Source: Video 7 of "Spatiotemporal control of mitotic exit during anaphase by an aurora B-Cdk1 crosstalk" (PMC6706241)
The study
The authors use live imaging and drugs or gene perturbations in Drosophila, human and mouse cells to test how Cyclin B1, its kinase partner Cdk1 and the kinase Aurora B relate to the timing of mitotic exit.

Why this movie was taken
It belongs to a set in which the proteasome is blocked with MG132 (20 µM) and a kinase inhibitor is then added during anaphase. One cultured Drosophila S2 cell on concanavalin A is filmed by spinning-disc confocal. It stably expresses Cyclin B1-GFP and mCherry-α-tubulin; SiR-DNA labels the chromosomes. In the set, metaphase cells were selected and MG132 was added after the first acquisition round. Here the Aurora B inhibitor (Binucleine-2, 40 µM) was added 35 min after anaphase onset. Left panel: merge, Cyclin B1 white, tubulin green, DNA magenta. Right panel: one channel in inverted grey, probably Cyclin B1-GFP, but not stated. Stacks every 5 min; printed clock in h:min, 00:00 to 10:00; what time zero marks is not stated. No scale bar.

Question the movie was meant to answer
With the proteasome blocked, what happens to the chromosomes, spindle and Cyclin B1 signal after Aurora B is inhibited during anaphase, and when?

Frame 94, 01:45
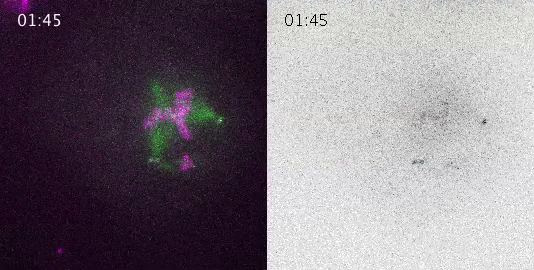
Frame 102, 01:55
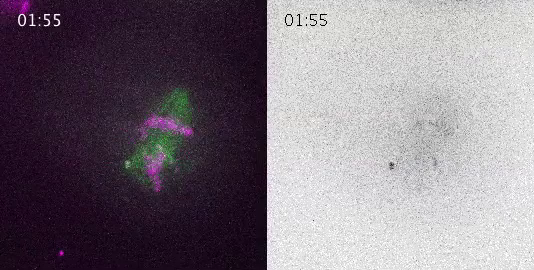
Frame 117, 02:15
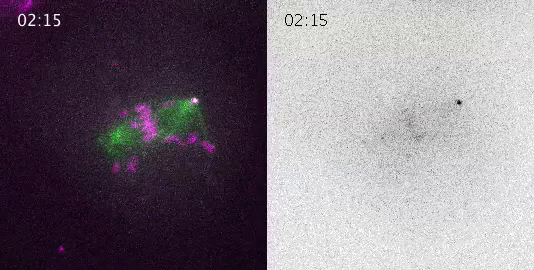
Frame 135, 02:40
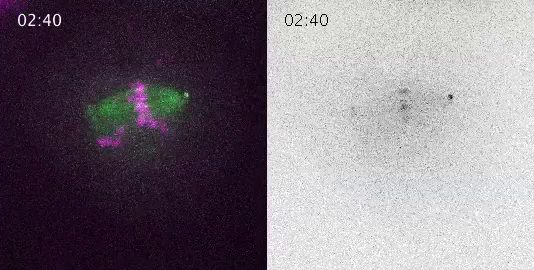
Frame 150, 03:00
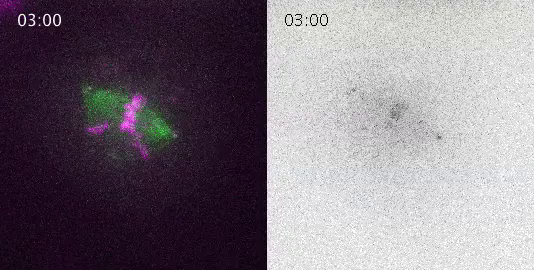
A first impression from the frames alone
Cyclin B1 returns to chromosomes after anaphase, although the proteasome is blocked and Aurora B inhibitor is present. Seen: plate foci present at 00:00-00:20 fade by 00:50-01:00. Discrete signal is back across the chromosomes and on a stray piece by 01:45, three foci mark the plate at 02:40, and foci persist at 03:00-04:20. The notes measured a level cell-wide signal from 01:00 to about 03:00, so this looks like redistribution, not new protein. Established: in human cells Cyclin B1 binds unattached kinetochores. Inference: kinetochores return to a checkpoint-like state after sister separation. If Binucleine-2 worked, this recruitment needs little Aurora B activity. Signal is close to noise.

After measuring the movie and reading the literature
Cyclin B1 marks the chromosome plate again
In two of two fly cells (one with and one without an Aurora B inhibitor) whose protein-disposal machinery was blocked, separated chromosomes gathered into one plate again and Cyclin B1, a protein that keeps cells in division, was again enriched there; which structure it binds was not tested.

The tests that would settle this cannot be run on these movies: a kinetochore marker, sections in depth, and proof that Aurora B was off. What follows rests on two cells.

Cyclin B1 keeps Cdk1 active and is normally destroyed as sisters part. Here the proteasome is blocked; sisters separate, then drift back into one plate. Cyclin B1 becomes enriched on that plate in 2 of 2 cells.

In the main cell, Cyclin B1 on DNA over neighbouring spindle falls from 14.3 in late metaphase to 1.7 in anaphase, then climbs to 4.0, 7.9 and 10.3 by 3:55-5:00. Against the whole surroundings the swing is smaller, 6.2 to 15.7, so anaphase signal is low rather than absent. Spots on DNA go from 6.5 to 1.3 and back to nearly 4 per 1000 px. Plate-aligned profiles peak on the DNA in 62/62 sampled time points from 2:20 to 7:30, all from this one cell.

Video 5, without Aurora B inhibitor, shows the same: excess 2.7, 3.7, 6.4 and 9.3 as its plate forms, and a central peak in 48/48 time points from 4:55. Its earlier loss is visible but was not reliably measured. So the inhibitor is not required. Whether Aurora B activity is required is untested. Video 9 is no control: no plate re-forms, and its metaphase enrichment was not resolved.

The claim about stray chromosomes is undecided. The piece at 1:45 is near chance; a few later pieces exceed it, most do not. On average strays are dimmer than the plate (1.6 against 14.9 at 2:45-3:50), though focus and spindle glow affect them.

The first reader inferred a checkpoint-like state. I prefer a plainer reading, that a cell reverting to metaphase regains the metaphase pattern, because untreated Video 1 shows Cyclin B1 at the metaphase equator (by eye, no DNA label). The early weak signal before alignment and the few bright strays speak for the checkpoint reading, so I do not exclude it. Chromosome crowding may explain part of the rise. Redistribution of old protein fits the main cell's flat surroundings, but rising surroundings in Video 5 leave synthesis open.

The paper reports the reversal and normal kinetochore localisation, and measures centrosomal Cyclin B1 in Fig 3e. I found no account of the plate's recovery in what I read; Fig 6 and Fig 2 supplement 1 were not opened. Checkpoint reactivation with persistent cyclin is known in mouse oocytes and zygotes, and Cyclin B1 recruitment to unattached kinetochores in human cells. What is left as new is small and largely expected.

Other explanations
1. Checkpoint-like recruitment to unattached or tensionless kinetochores (first reader). For: persistent cyclin plus cohesion loss reactivates the checkpoint in mouse oocytes and zygotes (PMC3969274); human Cyclin B1 goes to unattached kinetochores (PMC6446853); signal starts before alignment and a few stray pieces exceed chance. Against: mean stray excess is below the plate's and the signal is strongest on the compact plate. Stray rings can include spindle glow and pieces can be out of focus, so this is moderate evidence. Attachment was not tested. 0.2; compatible with the best explanation.

2. Crowding, depth or focus. For: ring-relative excess rises only 2.5x (6.2 to 15.7) and foci density 3x; SiR brightness rises 1.3x but does not measure kinetochore density. Against: spindle-relative excess rises about 6x. Absence after exit does not test crowding, since a kinetochore pool would be gone then. May contribute; as main cause 0.15.

3. SiR-DNA bleed-through: bright DNA after 8:10 is level with its ring (-0.2 ± 2.0). Under 0.02. For tubulin I could not test the plate itself: green minus red is forced down under magenta DNA. Spindle-relative excess argues against it.

4. New synthesis. Against in Video 7: flat ring, falling total. For: Video 5's ring rises about 64 to 75 (neighbours contaminate the total) and Fig 3e's centrosomal signal recovers from about 0.35 to 0.5. Not excluded.

5. Needs Binucleine-2: against, 1 of 1 cell without it also shows the enrichment.

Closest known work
Nearest opened: PMC6706241 (source, passages and Fig 3): reversal to metaphase-like state and normal kinetochore Cyclin B1 are both reported. Left as new: only that the plate pool of Cyclin B1 is regained after reversal, in 2 cells.

PMC3969274 (opened in passages): mouse oocytes and zygotes with non-degradable cyclin B and Cdk1-resistant separase reactivate the checkpoint. Same principle; different species and read-out.

PMC6446853 (opened in passages): human Cyclin B1-Cdk1 recruited to unattached kinetochores by Mad1, including in MG132-arrested cells given nocodazole, and late in exit when PP2A-B55 is depleted. Same protein and re-recruitment; needs a spindle poison.

Abstract only: PMC7298293 (Cyclin B1 scaffolds Mad1), PMC2964898 (yeast checkpoint re-engagement on cohesion loss), PMC5929406 (Aurora B not needed to recruit most checkpoint proteins).

Not readable: PMC2096604 (Bentley 2007). Not opened: Potapova 2006, cited for mitotic reversal.

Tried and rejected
Random-displacement null: mostly positive after 2:20 but noisy, so replaced by ring, foci and aligned-profile measures.

Withdrawn from my first draft: 'tubulin does not peak at the plate' (the green-minus-red measure cannot show it); absence after exit as evidence against crowding; 'stray pieces no brighter than chance' as a flat statement (several exceeded it).

Video 5 masks before about 1:50 hold little DNA (mean 112 px at 1:05-1:45) and miss metaphase, so its earlier values are not used. Video 9 as a negative control: rejected, its own metaphase was not detected by the spindle-relative measure.

